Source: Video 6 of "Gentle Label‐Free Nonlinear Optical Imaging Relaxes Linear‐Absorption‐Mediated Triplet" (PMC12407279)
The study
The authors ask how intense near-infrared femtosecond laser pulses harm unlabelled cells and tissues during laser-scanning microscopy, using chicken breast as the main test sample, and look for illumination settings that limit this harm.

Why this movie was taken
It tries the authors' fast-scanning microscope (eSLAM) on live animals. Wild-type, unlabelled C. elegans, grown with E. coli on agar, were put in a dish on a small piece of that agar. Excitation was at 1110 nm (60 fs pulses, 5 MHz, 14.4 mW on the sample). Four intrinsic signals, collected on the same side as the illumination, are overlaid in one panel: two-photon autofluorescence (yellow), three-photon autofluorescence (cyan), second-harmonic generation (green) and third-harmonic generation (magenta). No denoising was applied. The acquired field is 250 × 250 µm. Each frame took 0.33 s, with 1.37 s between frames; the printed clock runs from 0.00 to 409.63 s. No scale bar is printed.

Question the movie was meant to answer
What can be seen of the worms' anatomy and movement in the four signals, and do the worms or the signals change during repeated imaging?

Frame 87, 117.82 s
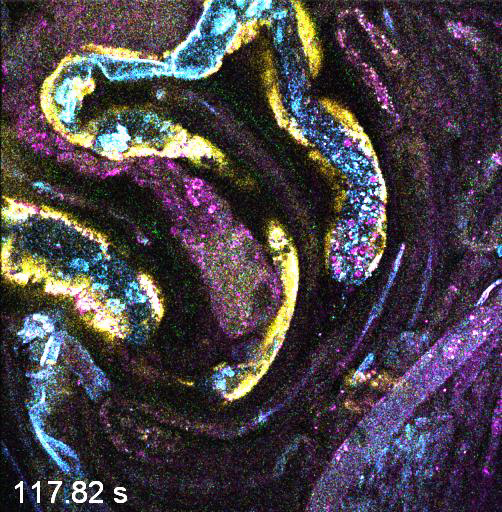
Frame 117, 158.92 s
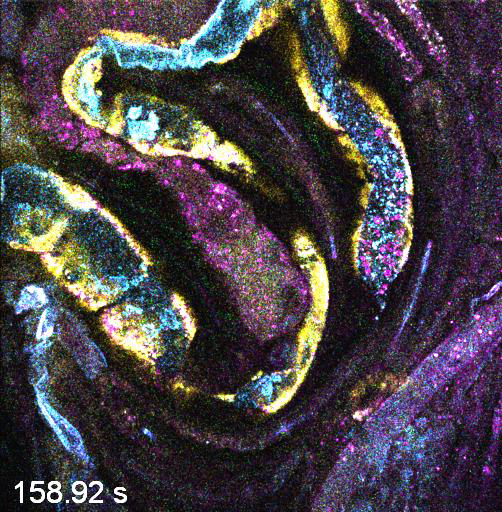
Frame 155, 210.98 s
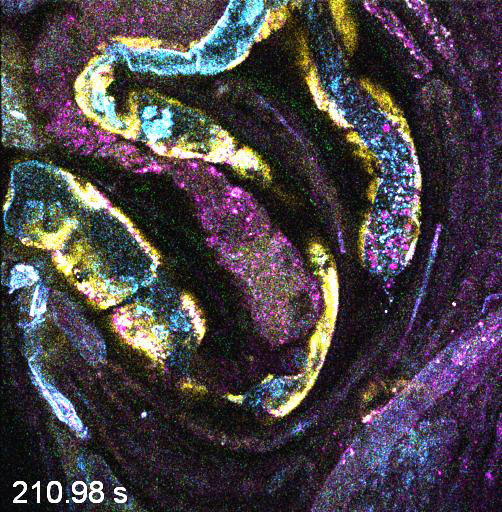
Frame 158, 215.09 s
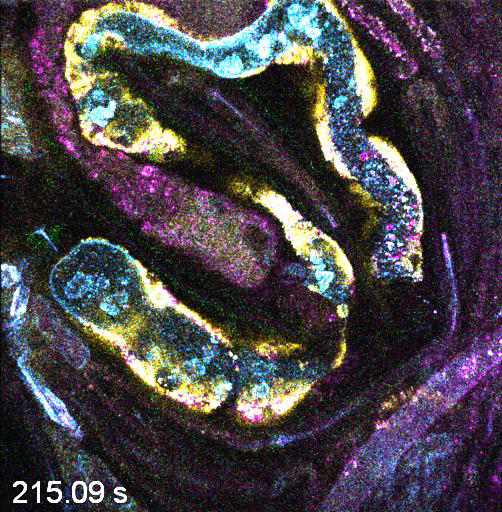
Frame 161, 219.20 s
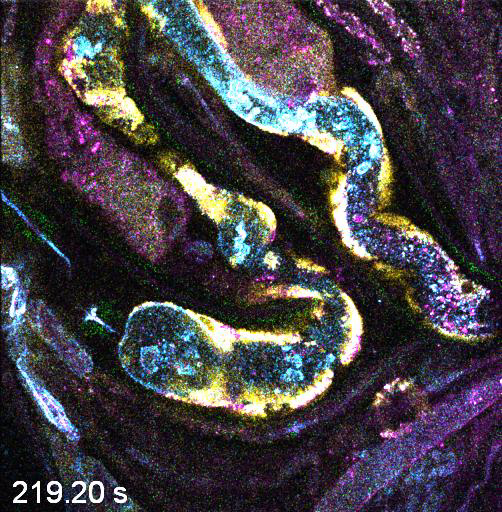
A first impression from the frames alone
A cleft in the front gut wall opens and closes with bending like a hinge. The frames show a narrow dark cleft that splits the granule-rich wall at the same place on the gut. It opens in the bent pause posture (frames 87-155), stays with its tissue during the reversal, closes to a seam when the wall straightens (frames 171-180), and reappears late on both sides of the gut (frames 274-300). Luminal contents stay enclosed. Intestinal cells are known to be arranged in rings joined by apical junctions. I infer that the cleft is a ring border where neighbouring cells part on the basal side while the junction holds. Gut bending would then be concentrated at cell borders, sparing the cell bodies.

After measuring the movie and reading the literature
Slit in worm gut opens during bending
In one moving worm, a slit at a fixed place in the gut wall was open in nearly every measured frame in which that wall lay on the outside of a bend, and it opened and shut several times; it probably marks a border between gut cells, but neither that border nor a hinge action was tested.

What cannot be tested comes first. No membrane, junction or dye label is present and only one optical plane was imaged, so the slit's identity, the state of the junctions and leakage are unknown. All counts come from one slit in one worm.

A worm's intestine is a tube of large cells arranged in rings. Here it shows as a bright granular wall around a cyan interior. The slit in that wall is real. It keeps its place behind a recognisable vacuole, about 80 µm from the gut front, and averaging registered frames sharpens it. By eye it closes three times and reopens three times. It is not open throughout frames 87-155, as first reported.

Its link with bending is strong in one respect. With a strict fit, 21 of 22 frames in which this wall was convex had a gap of at least 5 µm. In the first fit it was 23 of 23, while positions 30 px either side gave 0 and 1 of 23. As the worm straightened after its reversal, the gap narrowed with curvature (rho 0.59, 14 frames).

Other measurements went against a simple hinge. My first overall correlation (0.76) leaned on poor fits and is withdrawn, as is the claim that the slit shuts when the wall is hollow. During the pause, this wall's curvature did not predict the gap (rho -0.15, 13 frames). Using the opposite wall instead, all 7 frames with that wall hollow were open, but 8 of the 23 others were open too. Once open, the gap did not widen with more bending. And in frames 164-167 unbroken wall ahead of the slit bent sharply with no gap. So bending is not concentrated at this slit.

A border between neighbouring gut cells parting on its outer side, with some lag, is still the best explanation, at about 60%. The fixed place, the line across the tube and a seam on the other wall fit it. The offset of the opposite gap at 170-176 does not fit a straight ring border. Body roll or a focus change revealing a standing groove is the main rival, and the loose link during the pause keeps it alive.

The source paper does not mention the slit. Its worm figure shows nicks at 351 s without comment. The nearest paper I opened proposes that a junction-attached filament sheath buffers the gut lumen during movement; it does not, in the passages read, show outer clefts opening. What is left as new is the sight itself, in one animal. Junction-labelled worms imaged in several planes while bending would decide it.

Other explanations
1. Body roll or focus change bringing a standing groove in and out of the section, about 23%. For: single section; wall thickness and granularity differ between episodes; the pause cycles are only loosely tied to curvature. Against: the vacuole and cyan bodies stay in view while the cleft opens and shuts. Not excluded without z-stacks.
2. A crease or granule-free band inside one cell, about 14%. For: other small nicks on convex walls. Against: same place each time, sharp edges, line across the tube.
3. Laser damage, about 2%. For: repeated imaging. Against: it closes and reopens; a similar nick is present at frame 1.
4. Noise or display artefact, about 1%. Against: averaging sharpens it; control positions rarely show it.

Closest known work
Nearest: PMC7035338 (opened, passages), C. elegans intestinal intermediate filaments. It proposes that the endotube, attached to the apical junction and lying between stiff brush border and soft cytoplasm, buffers distortion of the lumen from feeding and movement. Same: a reinforced inner side in a soft, moving gut. Differs: immobilised worms; no basal clefts opening with bends in the passages read. Left as new: only the sight of a cleft in one live worm's gut wall that opens and closes during movement.
PMC10281669 (opened, passages): filament mutants with luminal widening and cytoplasmic invaginations; not reversible outer clefts.
PMC3879321 (opened, passages): label-free THG and two-photon imaging of worm gut; supports reading the granular wall as intestine; no bending in the passages read.
PMC9492717 and PMC8245128 (not opened, abstract openings only): gut flows; embryonic lumen continuity.
Ten searches found no report of it; only titles and abstracts of open papers are covered.

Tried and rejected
Closing-residue area with skeleton midline: mask merged with the neighbouring worm. First wall-fit script failed. First curvature fit: 4 frames dropped, and its concave class and overall rho of 0.76 withdrawn after the two-sided fit. Fine contour curvature at the cleft: biased by the notch, used only away from it. Graded widening: tested, not found. Opposite-wall test: supportive but incomplete. Other movies cannot test it.

